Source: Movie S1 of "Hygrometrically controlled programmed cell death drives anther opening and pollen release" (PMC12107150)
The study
The authors control the humidity around flowers on intact plants, compare lines with different stomatal numbers, and image markers of cell compartments in anther tissues, to ask what governs the timing of dehiscence.

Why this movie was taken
It is a live recording of anthers on stamens still attached to the plant, complementing confocal images of removed stamens. The line is pUBQ10::VAMP711-YFP, which labels the tonoplast (vacuole membrane), shown in a magenta-fire colour scale. The flower bud was opened, sepals and petals were taped to the slide, and the flower was imaged dry on a vertical-stage spinning disc microscope (10x objective). Frames are maximum projections of z-stacks with nonlinear brightness adjustment. Single panel; the clock (mm:ss) runs from 00:00 to 20:25 over 36 frames, about 35 s apart on average. Scale bar 100 µm. The caption gives no humidity treatment for this flower.

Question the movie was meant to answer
Do the anthers and their tonoplast signal change over about 20 min, and if so, when, where and in what way?

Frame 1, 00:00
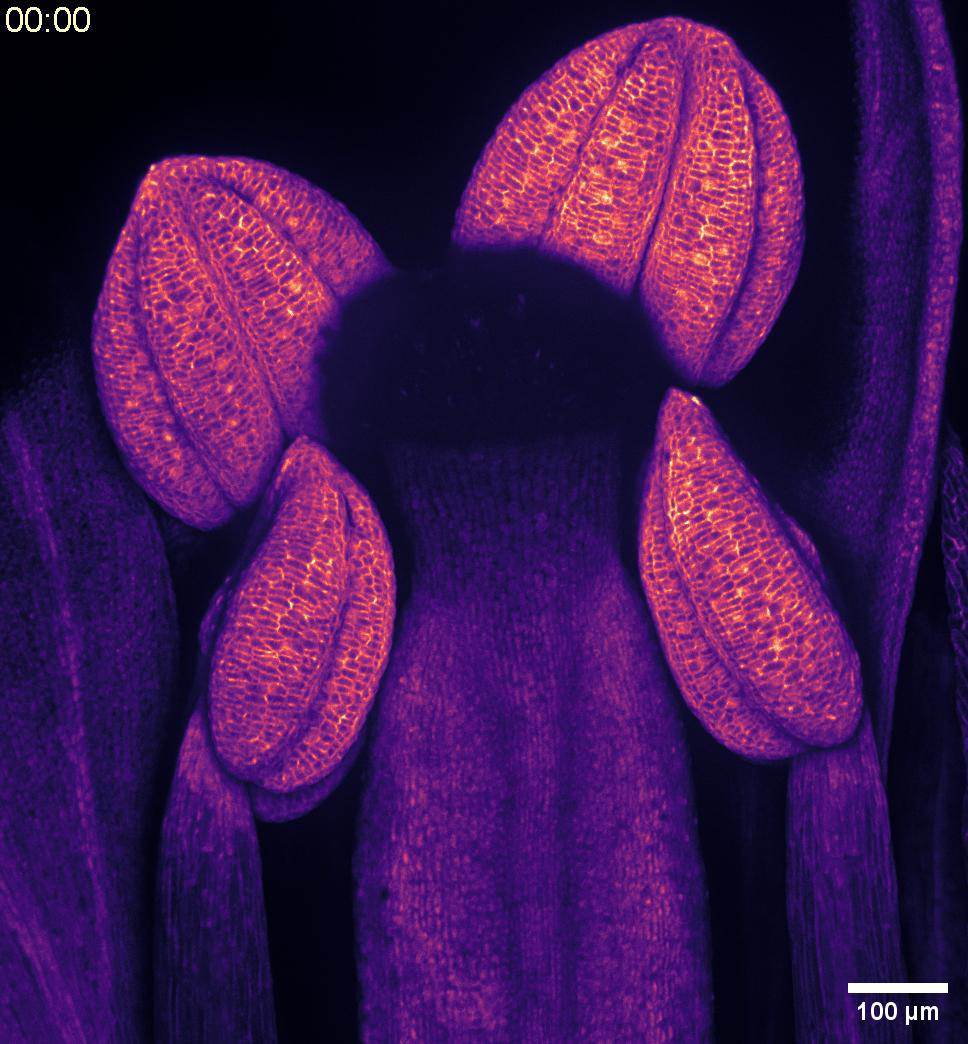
The stamens of an opened bud surround the pistil, and each anther holds its pollen in paired lobes whose locules are sealed by a thin wall. In Arabidopsis, the septum between paired locules breaks down late in development, leaving the stomium, a line of weak cells in the furrow, as the last seal. The epidermis and the endothecium, with its thickened wall bars, then lose water. Their uneven shrinkage is thought to pull the stomium open and bend the walls back. Water may leave by evaporation, partly through anther stomata, or be withdrawn through the filament, hence the study's interest in humidity and stomatal number. Most of a wall cell's water sits in its vacuole, so VAMP711-YFP on the tonoplast can report whether these compartments stay inflated, shrink or collapse.

At the start, all four anthers in view are closed and plump, with intact furrows, smoothly convex lobes and no exposed pollen. Their surface cells form a regular mesh of tonoplast signal around dark interiors, as expected if large vacuoles press against the cell edges, so the cells are probably still turgid. No pollen is evident on the dim stigma. Whether septa have already broken cannot be seen from outside, so the anthers' nearness to opening is unknown.

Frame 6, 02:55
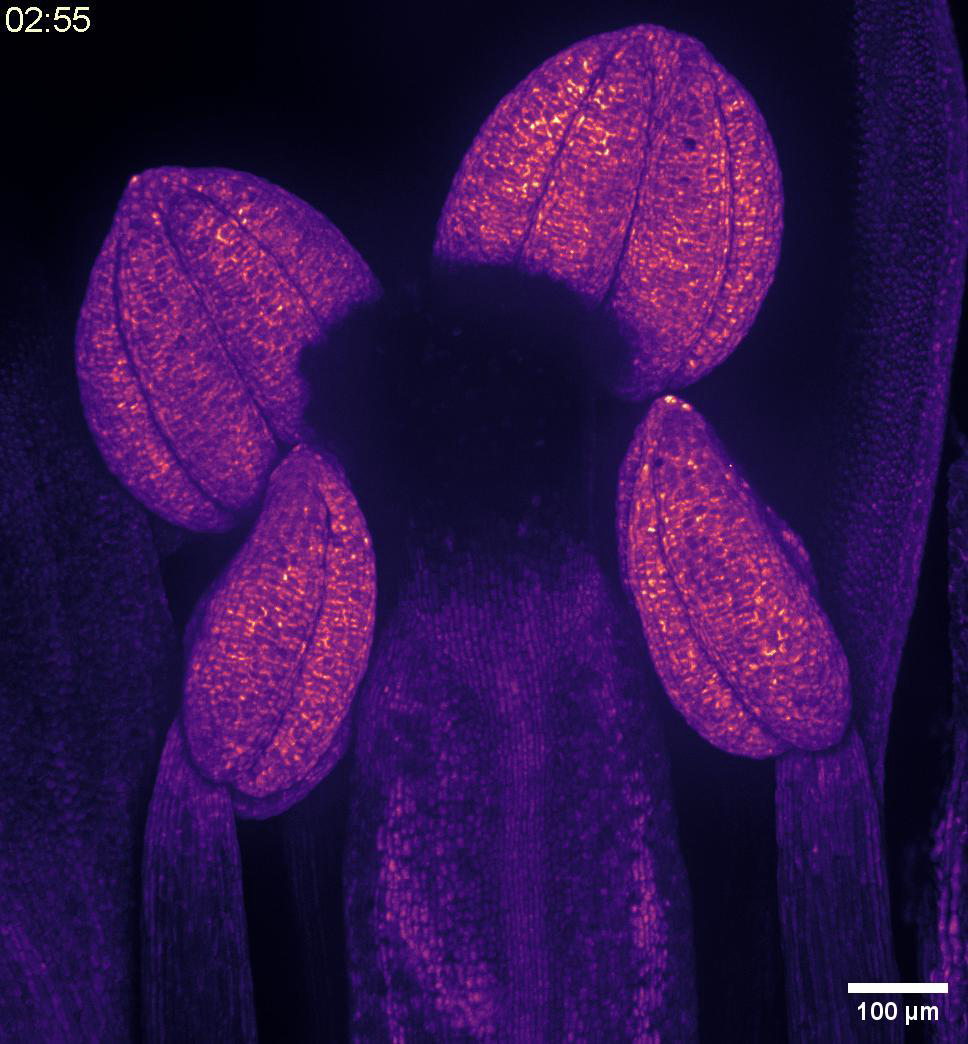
The anther surface cells lose their inflated-vacuole pattern within about a minute, while every lobe stays shut. The tonoplast mesh holds until about 01:45. By 02:20 it has broken into grains and short fragments, most completely on one side of the uppermost anther, and by 02:55 the change has reached all four anthers, leaving only patches of bright network. The likeliest reading is that the epidermal vacuoles are rapidly losing water, so their membranes crumple or fold as the cells flatten.

The petals or sepals on both sides of the flower change in the same 35 s step: their signal drops by roughly a fifth to a quarter and their visible veins vanish. Either the exposed flower is drying as a whole, or the imaged depth shifted just then. A shift alone explains the anthers poorly, because neighbouring lobes of one anther differ, the upper-left anther keeps part of its mesh a frame longer, and the furrows stay sharp. The ovary had already turned patchy by 01:10.

The lobes keep nearly their full width and the furrows narrow to thin, unbroken lines, so surface cells apparently deflate before the wall bends or the stomium parts.

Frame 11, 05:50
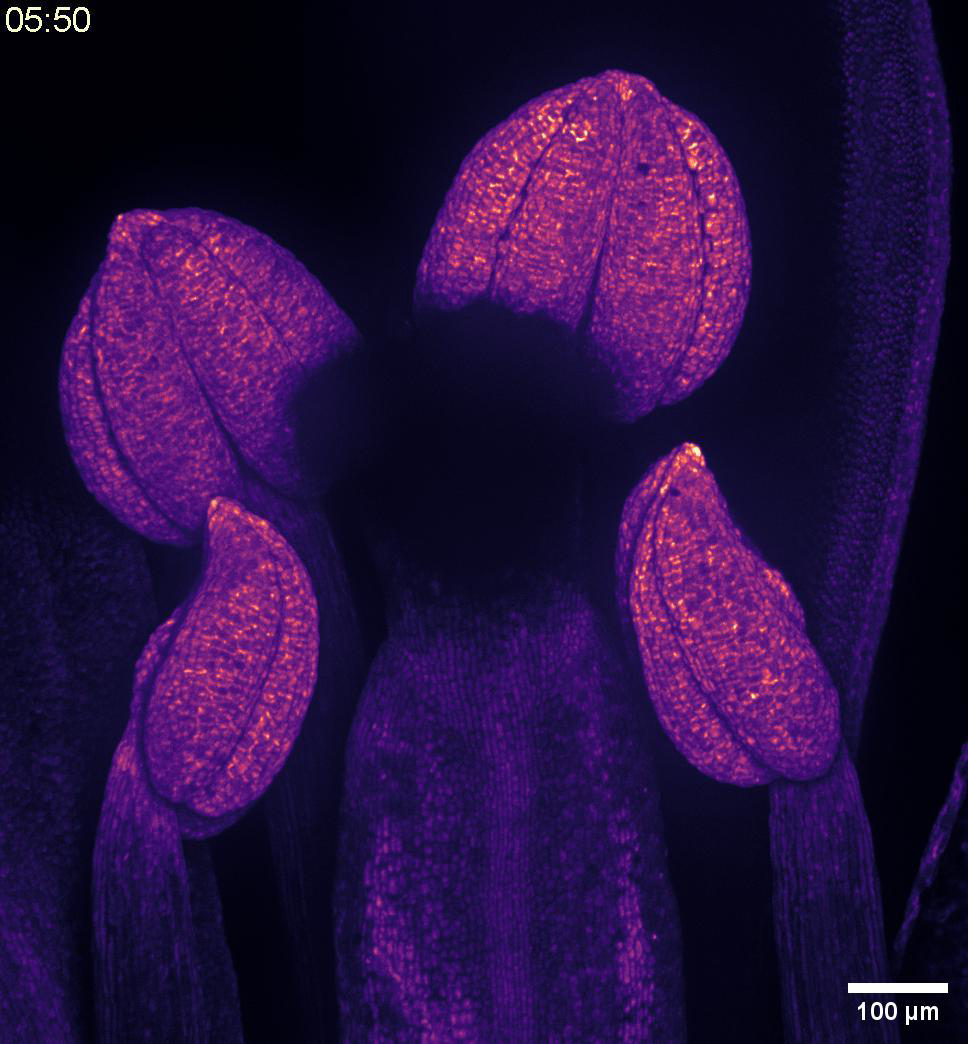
The anther walls now shrink as whole tissues, following the earlier breakdown of the vacuole pattern. All four anthers shorten by roughly 7–10%, and the uppermost narrows by about 4%. Their tips draw into beaks, and the two lower anthers become concave below the tip, clearly so from about 04:40. Some of the apparent shortening could come from tilting, since the style and stigma blur and fade as if the flower were shifting through the imaged depth, but the new hollows suggest real water loss and uneven contraction.

Most remaining bright tonoplast patches also fade: a ring of cells in the upper neighbour of the lower-left anther persists until 05:15 and is nearly lost by 05:50. A few bright outlines beside one outer furrow of the uppermost anther, near its tip, remain at 05:50. These cells are probably just slower to deflate, while grainy, crosswise-streaked signal prevails elsewhere.

By 05:50, the outer furrows of the uppermost anther have kinked edges with small dark notches. Shrinking walls may be straining the stomium there, but no pollen or clear gap shows, so dehiscence cannot yet be called.

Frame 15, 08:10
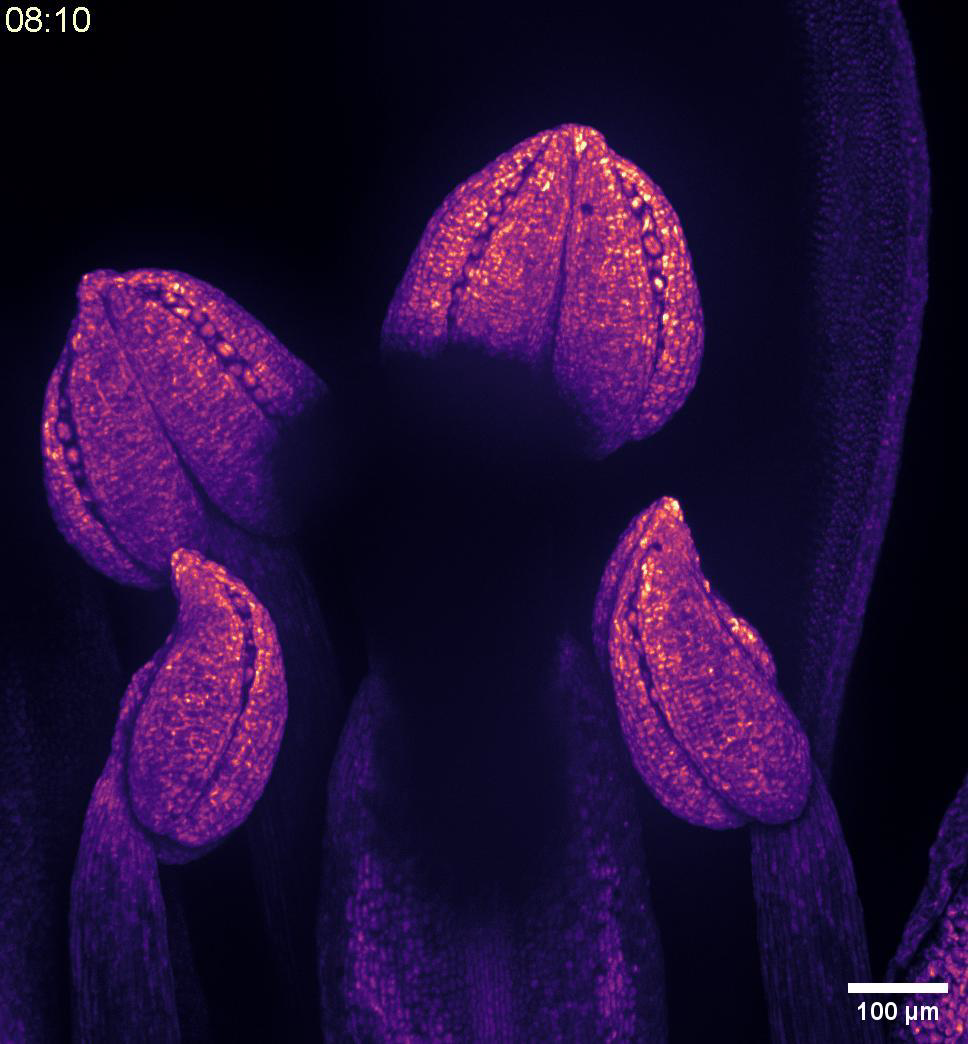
The anthers now begin to dehisce: the stomium appears to be giving way along the outer furrows. The notches in the uppermost anther deepen from 06:25 and become a chain of rounded bodies separated by dark gaps by 07:00, supporting the earlier strain reading. Its upper-left neighbour follows, changing most between 07:35 and 08:10. The lower-left anther opens mainly in its tipward half, and the lower-right shows only a short row of dark gaps and the first rounded bodies, also toward its tip.

The bodies, roughly 15–25 µm across and some ring-like, are probably pollen grains exposed in narrow slits. Their signal could be marker or autofluorescence, and separating or rounding stomium cells remain possible.

The middle groove between the two thecae, over the connective, stays closed, so shrinkage is parting a predefined weak line rather than tearing the wall at random. The uppermost anther has narrowed by roughly another 7–10% and no lobe wall has folded back, so the seal fails before large-scale wall bending.

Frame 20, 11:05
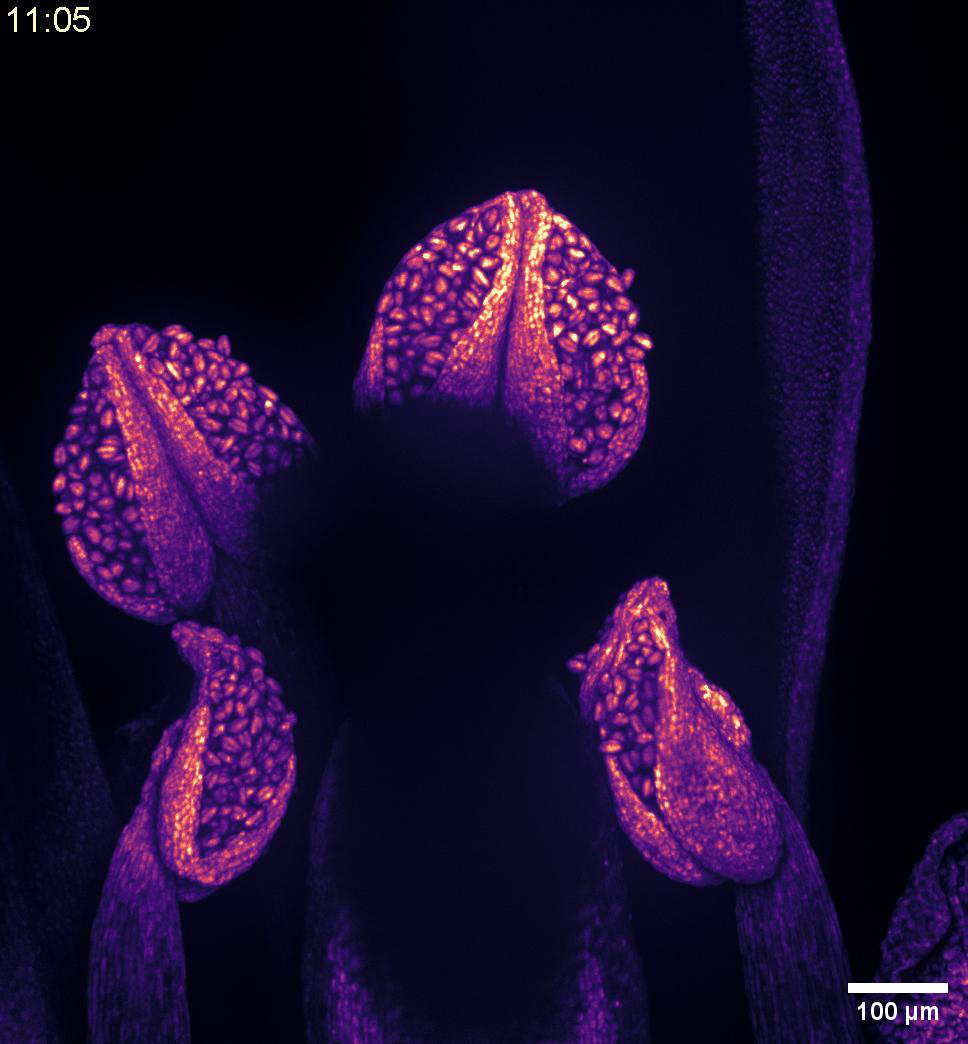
All four anthers now fully dehisce: within about three minutes the stomium slits become broad openings and the walls fold back, exposing the pollen. In the uppermost anther, one slit gapes by 08:45 and the other widens mainly from 09:20 to 10:30; the lower-right anther opens least and keeps most of its wall. Most slits widen first toward the tip and then extend toward the base, although the outer slit of the upper-left anther is widest at mid-flank early on. The walls between slit and connective retract into narrow, bright bands, probably because tissue is folded and compressed rather than because marker increases. This fits drying outer cells shrinking against the stiffer, barred endothecium and curling the wall outward.

The exposed bodies are clearly pollen, settling the earlier doubt. Each visible opening leads into one undivided, pollen-filled space, so the septum had presumably already broken down. Along the upper-left anther's outer slit, grains rounded until about 09:20 become mostly elongated by 11:05, and rounder grains persist near the newly opened base of the uppermost anther, so pollen probably dries and folds in at its apertures. In the lower-left anther, many grains are already elongated in the narrow slit at 08:45–09:20, so drying may begin before or at opening. Most grains stay on the anther, presented rather than ejected.

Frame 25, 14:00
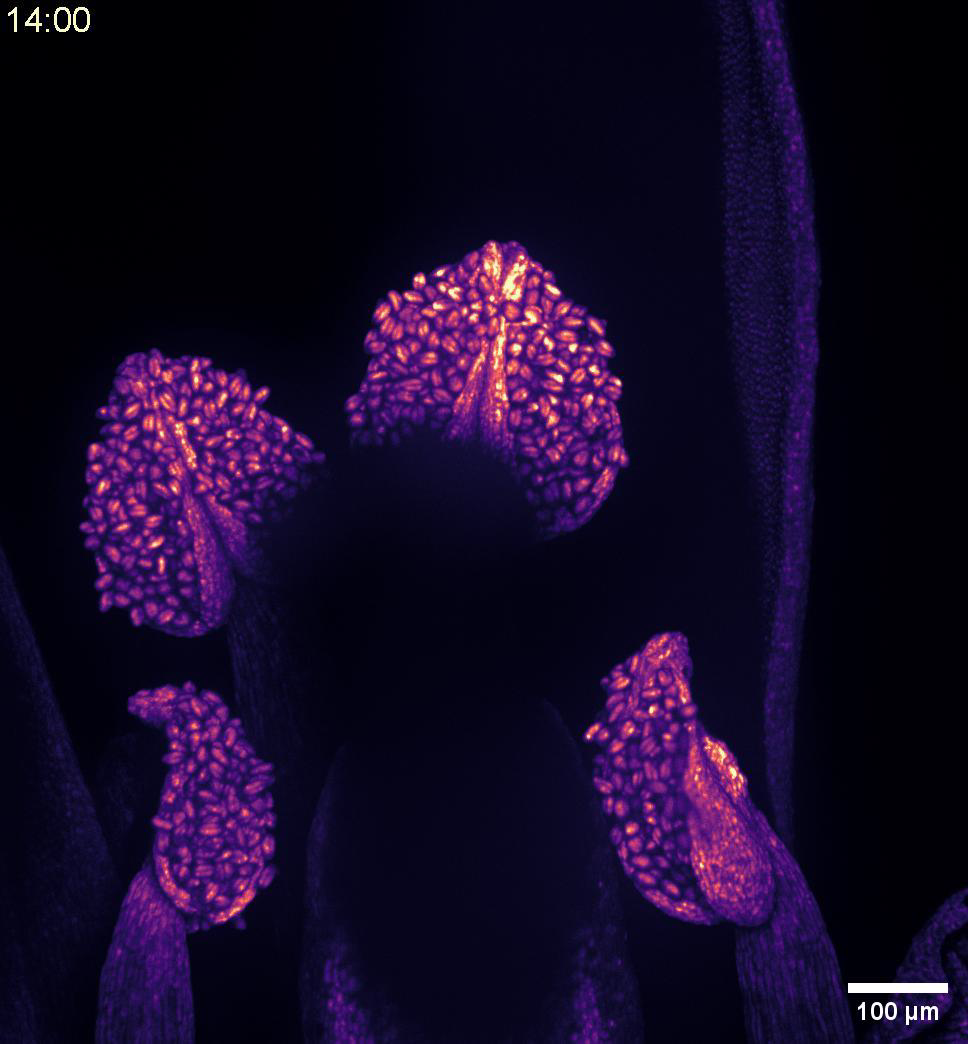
The anthers go from open to nearly everted: the lobe walls keep curling back, turning the pollen-bearing inner surfaces outward and hiding most of the former epidermal face. In the uppermost anther, the two retracted walls pinch together and grains bridge the groove near the tip by 12:50, leaving a narrow basal wedge of wall. The lower-left anther loses most of its visible flank wall by about 12:50. Its upper-left neighbour's groove is partly covered only by 14:00, and the lower-right keeps a broad wall flap. Continued drying of the outer wall against the stiffer endothecium probably drives this curling.

The anthers also shrink by roughly 5%, the lower-left by more, although tilting may contribute as the flower shifts. Rounder grains near the uppermost anther's base become elongated by about 13:25, supporting pollen drying after exposure. The grains stay attached, probably held by sticky pollen coat. A neighbouring floral organ also appears narrower, consistent with general drying or rotation.

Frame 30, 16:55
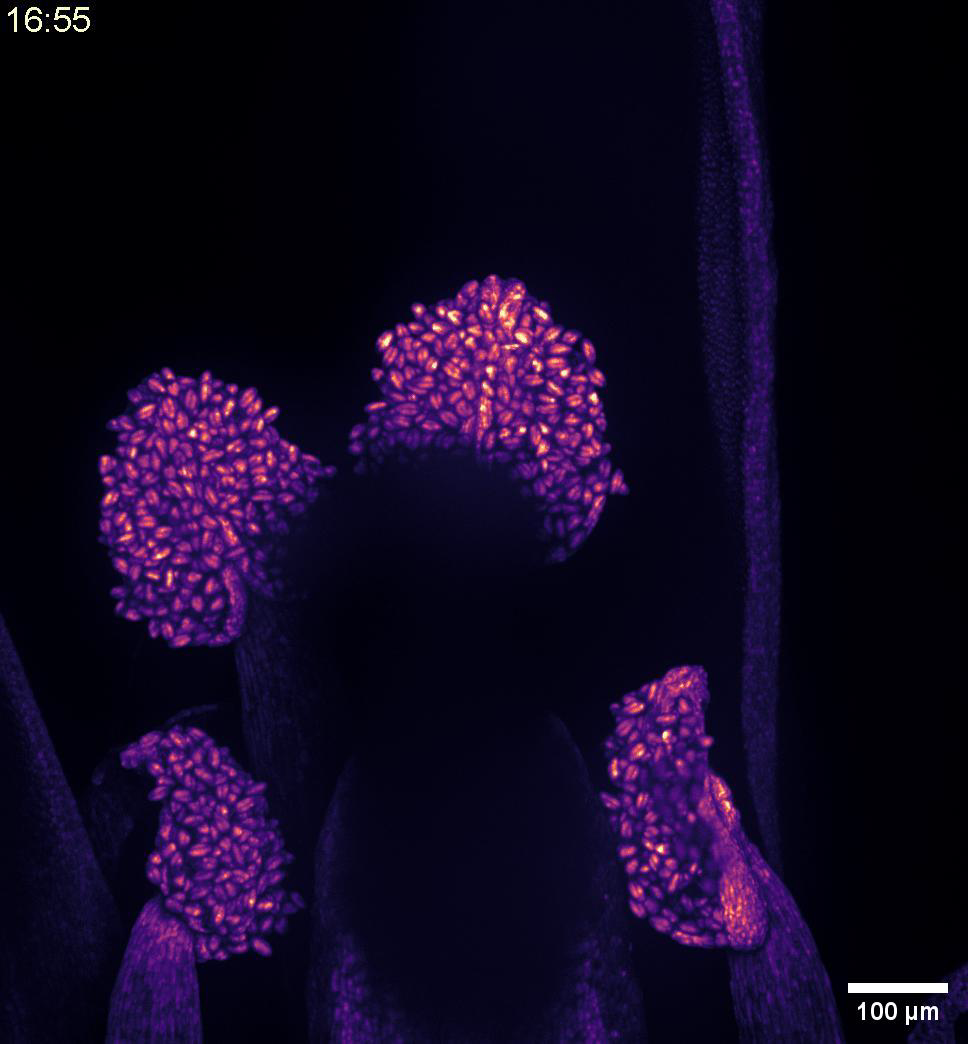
Three of the four anthers come close to being inside out, and their eversion then slows. As the walls keep curling back, the two halves of each anther seen face-on close over the connective. In the upper-left neighbour, the groove is mostly covered by 15:45, leaving a short wall remnant near the base. In the uppermost anther, the basal wedge shrinks to a thin strip by 16:20, with little change afterward. The lower-right anther still lags, but its wall flap narrows to roughly half. The lower-left anther loses its bright basal rim by about 15:45, so eversion has reached its base.

The slowing suggests that the outer walls have lost most of the water that can drive bending, or that the curled halves now press against each other. The uppermost anther also narrows by about 10% except close to its tip, consistent with continued drying and curling. Pollen stays elongated and attached, packed into a nearly continuous outward-facing layer that could be picked up on contact. Transfer to the dim, out-of-focus stigma cannot be judged.

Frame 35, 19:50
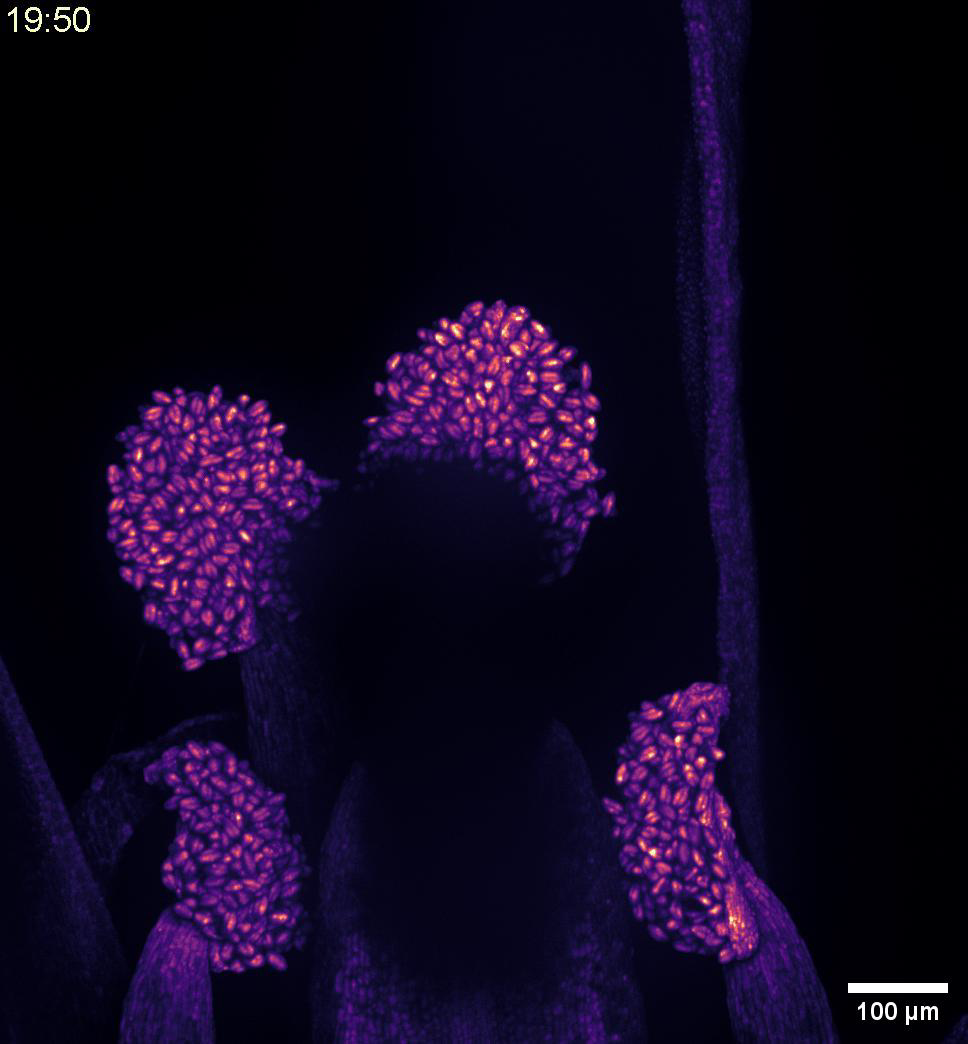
The anthers are completing eversion, with most of the remaining movement in the late opener. In the lower-right anther, the wall flap narrows to a thin basal strip, while dim grains in the central hollow become as bright as their neighbours by about 18:40. The locule floor is probably being pushed outward as the wall curls back, although a focus change could contribute. In the upper-left anther, the curled wall remnant at the base is still a clear band at 18:40 and is mostly gone only by 19:50, and the uppermost anther's strip is nearly covered by pollen. The lower-left anther barely changes beyond shifting with the flower.

So eversion is winding down at different times in different anthers and is latest in the one that opened least, as expected if each wall bends until its local water loss is spent. Pollen shape is stable, suggesting that the visible infolding from drying is largely finished. Grains remain attached. The filaments keep their lengthwise streaked signal and show no comparable collapse, so the dramatic deformation stays confined to the anthers.

